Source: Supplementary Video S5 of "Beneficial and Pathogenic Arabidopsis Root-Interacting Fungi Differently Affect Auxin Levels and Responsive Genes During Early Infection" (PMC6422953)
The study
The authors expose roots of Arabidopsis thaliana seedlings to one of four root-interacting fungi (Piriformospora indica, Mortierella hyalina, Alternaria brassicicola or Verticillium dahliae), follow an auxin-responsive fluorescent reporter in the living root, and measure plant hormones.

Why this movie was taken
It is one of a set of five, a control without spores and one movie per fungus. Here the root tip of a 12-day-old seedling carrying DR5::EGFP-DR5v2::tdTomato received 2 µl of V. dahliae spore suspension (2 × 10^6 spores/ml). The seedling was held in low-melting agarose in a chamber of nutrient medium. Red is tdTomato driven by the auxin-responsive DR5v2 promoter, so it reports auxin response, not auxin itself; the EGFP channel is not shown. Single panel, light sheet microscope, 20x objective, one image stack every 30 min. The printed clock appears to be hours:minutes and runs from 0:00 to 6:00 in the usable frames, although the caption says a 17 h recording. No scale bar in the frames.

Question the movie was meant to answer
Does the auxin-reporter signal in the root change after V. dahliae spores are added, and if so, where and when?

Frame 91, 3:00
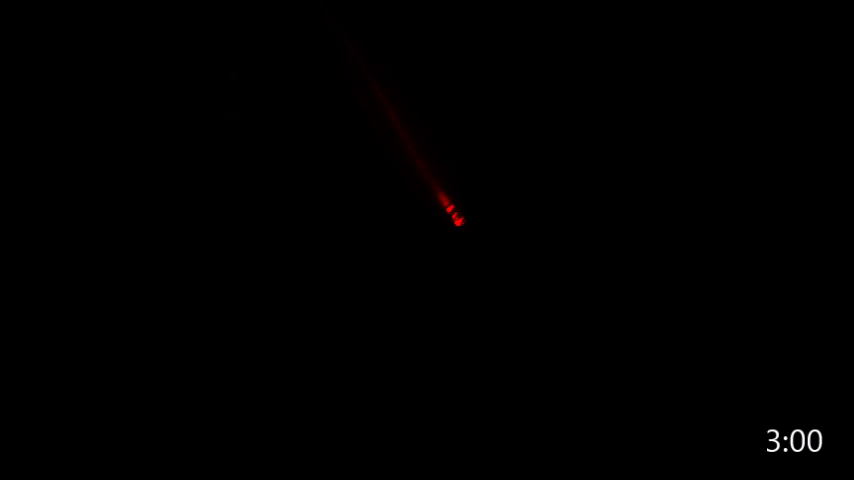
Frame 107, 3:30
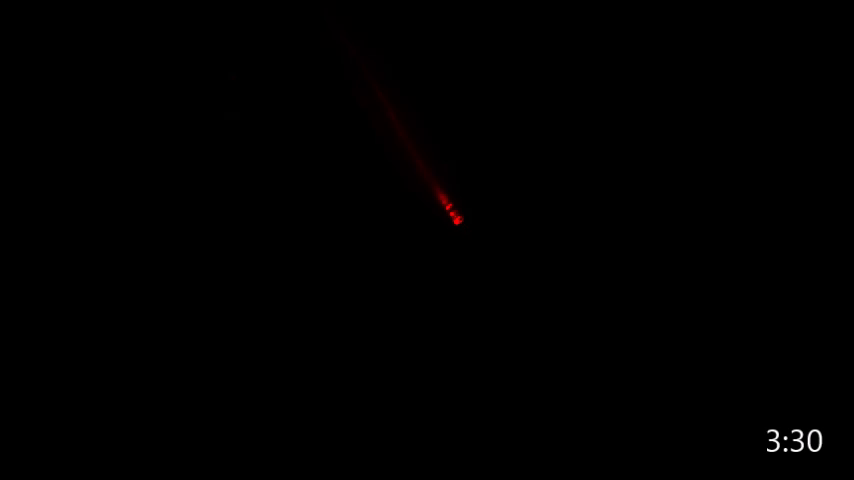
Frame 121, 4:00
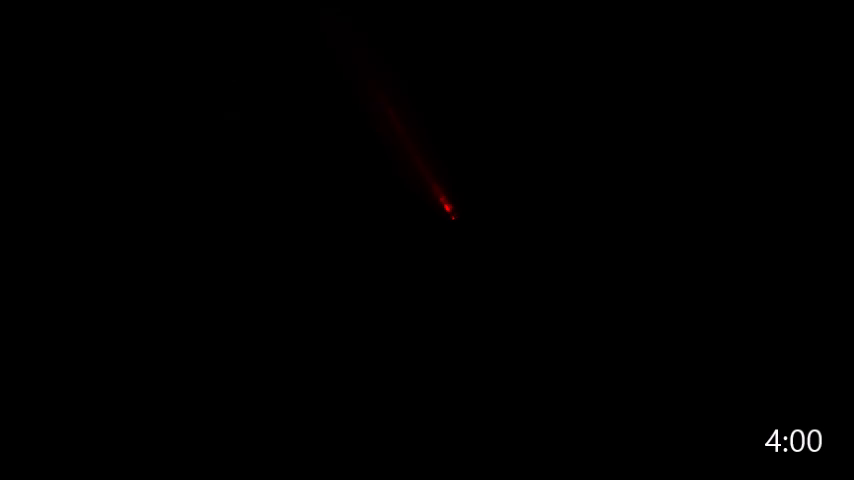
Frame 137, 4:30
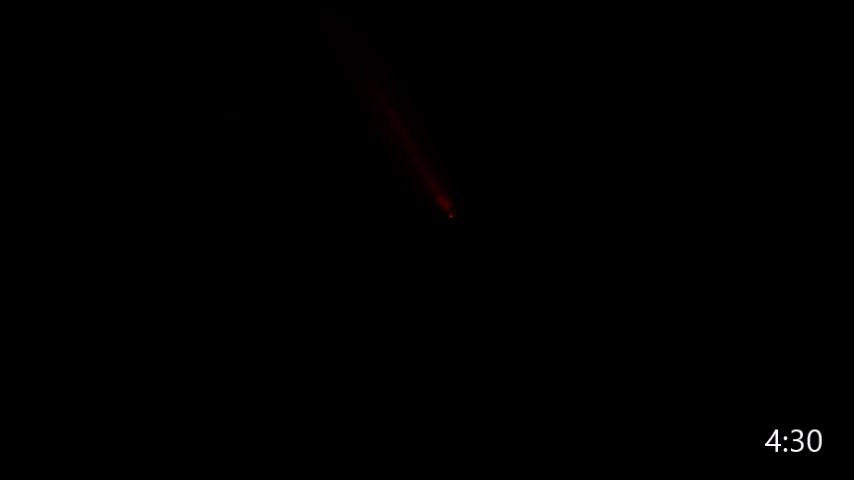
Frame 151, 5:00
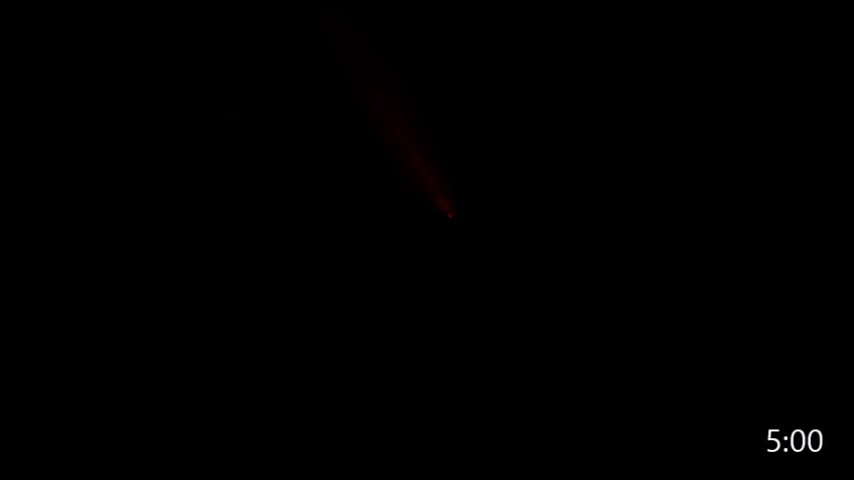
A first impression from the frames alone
The apical reporter maximum collapses group by group, in steps too abrupt for promoter shut-off. Seen: the large distal group loses about four fifths of its signal between 3:30 and 4:00, while the next group stays in place and keeps its signal. That second group then dissolves into haze by 4:30. Established: stable tdTomato should outlast its promoter by hours. Inference: groups of cells may fail or detach as units. The distal group goes mostly without leaving a visible haze, whereas the second leaves a haze, so two different processes may be involved, perhaps cap detachment first and leakage second. A mean-intensity curve would read this as falling auxin response.

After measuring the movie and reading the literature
Root-tip glow lost in steps: probably dying cells
In one root given Verticillium spores, the bright auxin-reporter cells at the tip lost most of their red signal within two half-hour steps while the root shrank back, which looks more like dying cells than auxin response being switched off, as the authors partly suggest.

The tests that would settle this claim cannot be run: there is no viability dye, brightfield, constitutive marker, EGFP channel or full stack in the movies. What follows is one root per treatment. 

A healthy root tip carries a short ladder of bright reporter cells, the columella and the meristem tip behind it (Fig 2). In the V. dahliae root this ladder collapses. Only one true image exists per half hour. Between 3:30 and 4:00 the distal group loses 80-86% of its displayed signal; the window behind it loses 8%, then 65% by 4:30. In 34 steps the control never loses more than 12% at the tip, and P. indica never more than 4%. 

The claimed order is less secure. The root was retracting, and the whole pattern moves 6-7 px at the critical step, nearly one tier spacing. That would mean the reader followed a different tier. But fitting the surviving bead alone gives +1 to +2 px, favouring the reader. Identity is unresolved. The haze was partly there before. In A. brassicicola, the only other collapsing root, the tiers dim and vanish together, which speaks against a general group-by-group rule. A repaired search that detects the separate distal body at 0:30 finds no bright detached piece at 4:00 or 4:30, so cap shedding is not supported within the field. 

In 2 of 2 pathogen movies, beads give way to haze, the root shortens and signal is lost for good. In 2 of 2 testable non-pathogen movies, the tip keeps growing without a cliff; M. hyalina is not testable. Toxic collapse of cells is the best reading, about 75%. Leakage and turgor loss are inference. Against it: root motion with sparse z-sampling may exaggerate the step; bead contrast also falls in P. indica; and in dying root cap cells the protein stayed inside the corpse (PMC7615778), so loss from the tissue needs another explanation such as quenching or degradation. 

The authors plot this fall, about 96, 64 and 28% at 3.5, 4 and 4.5 h (Fig 3B). Their Results speak of inhibited reporter activation, while their Discussion cites tissue destruction, toxic effects and cell death. IAA was not lowered by V. dahliae after a day (Fig 4). The finding is therefore largely in the source paper. What is left is modest: the blurring and retraction visible in its own movies support the toxic reading and warn against reading the curve as auxin response.

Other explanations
1. Promoter shut-off as main cause, about 8%. For: signal falls; Results say fungal signals 'very likely inhibit the activation of the reporter gene'. Against: 80-86% lost in 30 min, haze, retraction. 
2. Focus, z-slip or sparse z-sampling as main cause, about 10%. For: 6.68 um sheet with 20 um z setting; pattern moved 6-7 px at that step. Against: loss persists to 17 h and occurs in both pathogen movies, not in the control or P. indica. It may contribute to the single step. Full stacks are needed and not available. 
3. Detachment of the distal cap as a unit, about 4%. For: little haze at the old position; a separate distal body at 0:30 is no longer separate at 1:00. Against: a repaired search, which does find that 0:30 body (peak 235), finds nothing beyond the tip at 4:00 or 4:30 (0) and at most 5 grey levels off axis; it cannot see pieces outside the field or imaged depth. A. brassicicola also loses distal signal without a distal haze. 
4. Bleaching or phototoxicity alone, about 3%. Same settings stated for all recordings; control lasts 17 h. Against my dismissal: the control tip does decline, 54077 -> 36037 over 17 h, and the authors mention bleaching at the tip at 24 h, but in small steps.

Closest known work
Nearest: PMC6422953 (source, opened). Same recording; plots the collapse and proposes toxic cell death. Left as new: only the blurring and retraction seen in its own movies, and an unresolved tier order. 
PMC7615778 (opened, passages): dying Arabidopsis root-cap cells lose nuclear fluorescent protein abruptly (3-min imaging), including NLS-tdTomato lines. Same: sudden loss of nuclear signal marks death, not promoter state. Differs: developmental death of lateral root cap cells, no fungus or auxin reporter, and signal stayed in the corpse, not the apoplast; that last point goes against simple leakage out of the tissue. 
PMC5918912 (opened, passage): names a DR5v2::NLS-tdTomato plasmid; does not show that the source's pGWB601 construct is nuclear. 
PMC11556792, PMC10231456 (not opened) and PMC4962994, PMC8353158 (not opened): context only.

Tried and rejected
First crops missed the root (7 first panel). The first off-axis search and one tip tracker caught the clock digits; the search was repaired with a positive control in a check. I first took the whole-pattern shift of -6 to -7 px as proof that the reader swapped two tiers; masked fits disagree, so I withdrew that. Bead contrast as a death marker was dropped because it also falls in P. indica. Its later A. brassicicola values are meaningless once no signal remains (21.38 at 3:30). Signal conservation was dropped because of saturation. A check crashed after printing the positions used; no images after that crash were relied on.

